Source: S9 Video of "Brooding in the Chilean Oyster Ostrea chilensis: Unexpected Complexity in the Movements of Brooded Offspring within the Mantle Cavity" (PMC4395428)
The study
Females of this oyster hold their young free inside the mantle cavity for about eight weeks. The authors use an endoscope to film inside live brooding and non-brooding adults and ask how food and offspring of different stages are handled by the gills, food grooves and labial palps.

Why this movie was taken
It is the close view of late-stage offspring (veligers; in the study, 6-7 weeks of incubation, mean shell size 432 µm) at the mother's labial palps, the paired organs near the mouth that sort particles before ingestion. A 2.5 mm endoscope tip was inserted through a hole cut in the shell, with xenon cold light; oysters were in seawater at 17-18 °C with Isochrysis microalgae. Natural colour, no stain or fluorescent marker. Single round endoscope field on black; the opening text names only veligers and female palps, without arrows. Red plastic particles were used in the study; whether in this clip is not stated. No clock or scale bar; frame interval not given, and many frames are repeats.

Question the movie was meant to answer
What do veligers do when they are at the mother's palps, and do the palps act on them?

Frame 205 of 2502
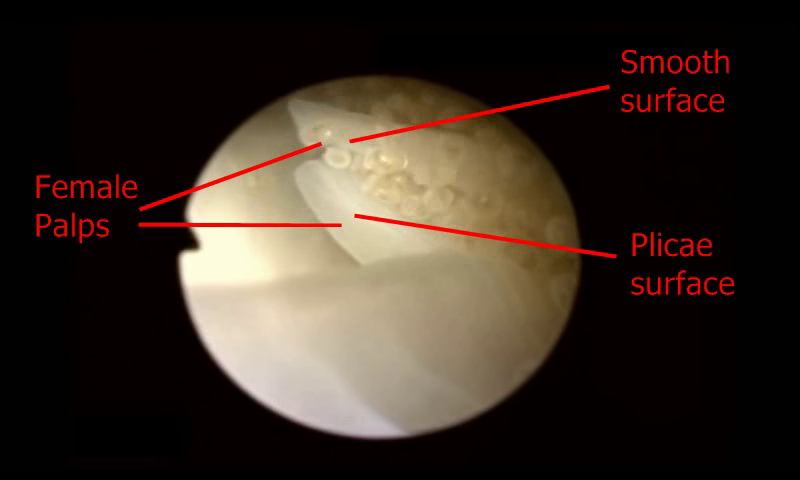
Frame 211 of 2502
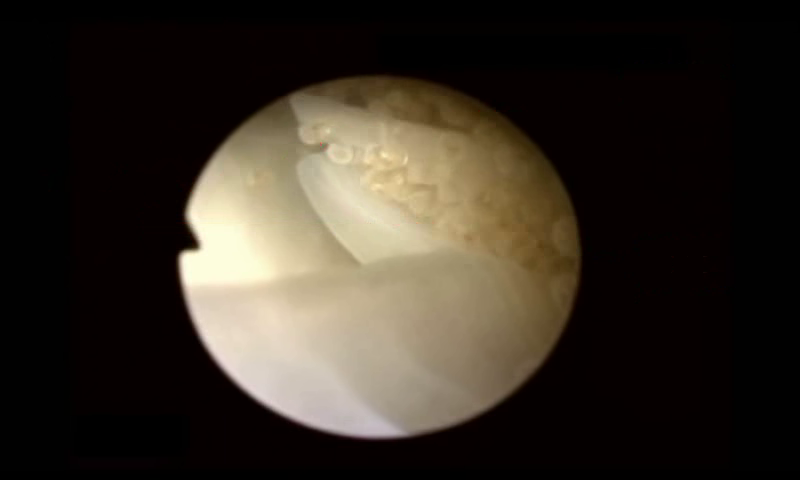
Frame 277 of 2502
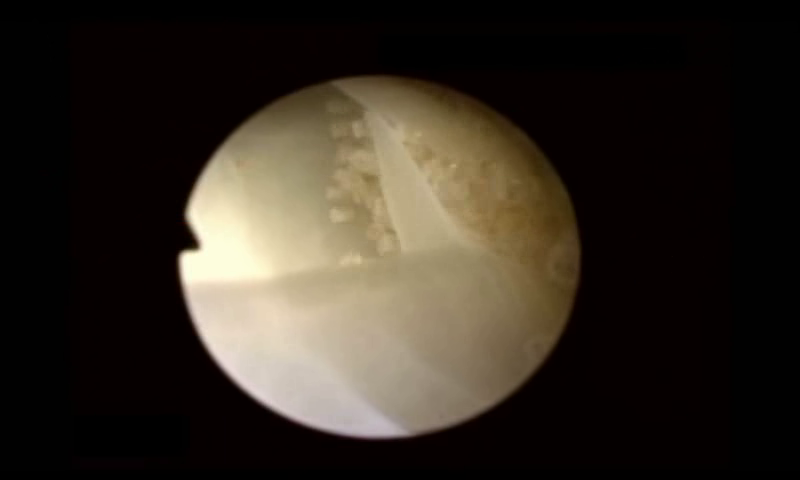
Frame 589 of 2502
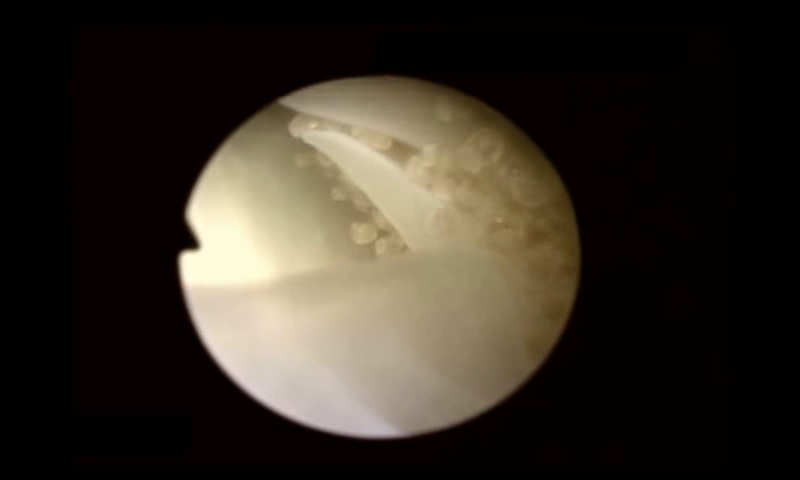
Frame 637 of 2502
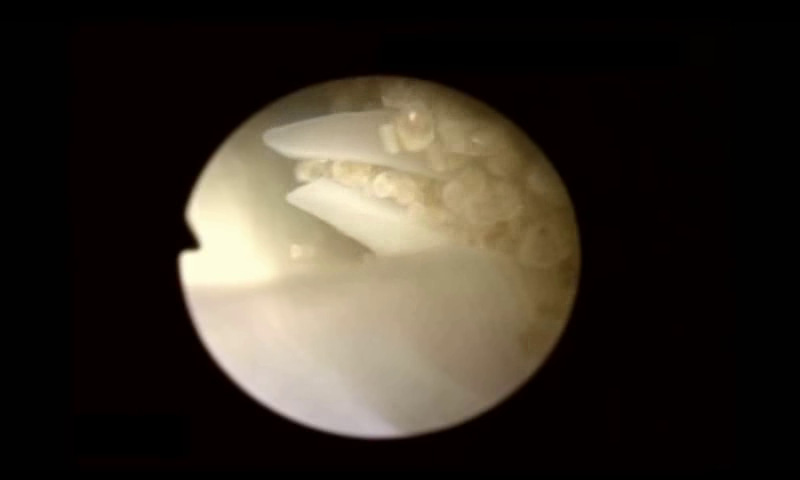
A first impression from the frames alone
Repeated one-way traffic of single veligers over the smooth palp face into the gap. In at least five separate episodes (about 96-146, 661-691, 1391-1471, 1561-1591, 2331-2381), single veligers move over the smooth face, cross the same margin and join the row between the palps. No reverse crossing is noted. Several crossings occur while the palp is almost still, so a palp stroke does not carry them. The smooth face is usually treated as non-sorting, so a delivery route for live offspring over it would be notable. Notes cite cilia on this face carrying particles to the folded face in another bivalve (Laternula elliptica). Cilia, a water current drawn into the slit, or directed swimming toward food are all possible. Caveat: the face is visible only when the palps are lowered, so reverse traffic in other postures could be missed.

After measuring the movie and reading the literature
Oyster larvae slip over mother's palp into gap
In one brooding Chilean oyster, about nine larvae in five bouts passed across the smooth outer side of one of the mother's food-sorting lips to the larvae held between the lips, with none seen going back over that edge in the frames examined, but others stopped there or came and went by other paths, and what moves them is untested.

What moves the veligers could not be tested: there are no dead larvae, beads or flow tracers at the palps in these movies. The automatic direction count was inconclusive, leaning outward in two of five windows. The claim below therefore rests on reading frames and on hand-digitised tracks in one animal.

Late veligers of this oyster gather at the mother's labial palps. The first reader saw single veligers pass over the smooth outer face of the upper palp into the gap, never the reverse. The movement is real: it is present in 5 of 5 claimed episodes, about nine veligers, with no return over that margin seen in the lowered-palp windows. By bout that is 5:0, which is weak, and some stretches were sampled sparsely. In D1, D2 and E1 the margin shifts by only 2-5 pixels while the veliger closes 36-51 pixels on it, so a palp stroke does not explain those. The centre passes the drawn margin in two of four digitised tracks (A1, D2); D1 and E1 end 3 and 7 pixels short, merged with the cluster. In B and C the palp moves too.

Three things weaken the idea of a delivery route. Two veligers tracked on the same face do not cross; they hold place from 726 to 766 while the tip rises, and their group is still outside at 811. Veligers also come and go by other paths: one rises beside the tip, returns, and drops away over the folded palp (1646-1701); another emerges above the tip and sinks behind it (2371-2441). So a net gain by the slit is not shown. And contact with the face is not visible.

In S12, loose embryos drift past the slit, which mildly favours swimming in veligers, but they lie in another plane. S13 is framed too closely; S6 and S10 show no palps.

The paper says veligers swim between the palps, citing this clip, and remain suspended until a countercurrent removes them; Fig 1 draws veligers on outer palp faces. The passages read do not describe this route or its direction. In Laternula elliptica, a ciliary current on the smooth outer face carries particles to the folded side, so a maternal route would be a new case of a known kind.

Verdict: observation confirmed for these veligers; cause cannot be told. Swimming plus local flow is most likely (60%), surface cilia next (25%). Dead veligers or same-sized beads on the face would decide.

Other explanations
1. Cilia on the smooth outer face carry veligers over the margin (about 25%). For: steady closing of 3-15 px per 5 frames in D1, D2, E1; such a current is described in Laternula. Against: stalled veligers on the same face; contact with the face not shown; no cilia visible.
2. Palp lowering or curling sweeps the margin past veligers (about 10% as main cause; may contribute in A, B and C). Against: D1, D2, E1.
3. Viewing bias (about 5%): the face is visible only when palps are lowered, and exits behind the palp or between sampled frames are missed, so true traffic over the margin is balanced. The optical-flow census, leaning outward in two of five windows, does not exclude this.

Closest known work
PMC4395428 (opened; source): veligers swimming and suspended between palps in this same clip, and drawn on outer palp faces; does not describe entry over the smooth face or its direction.
PMC9745791 (opened; Laternula elliptica), the nearest for the route: a transverse dorsalward current on the smooth outer palp surface conveys particles to the smooth dorsal area of the folded surface. Same: smooth outer face to folded side. Differs: another bivalve group, particles not live larvae, cilia-driven. What is left as new: the path itself in about nine live veligers of one oyster. Other hits were not relevant and not opened; classic palp literature is mostly outside this collection.

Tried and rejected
Template tracking slipped on A1, D1, D2 and E1 (overlay), so distances came from hand digitising. The optical-flow direction census disagreed between windows, leaning outward in two of five; not used as support. S12 embryos as a non-swimming control: suggestive only, out of focal plane. Frame rate and speed could not be recovered.

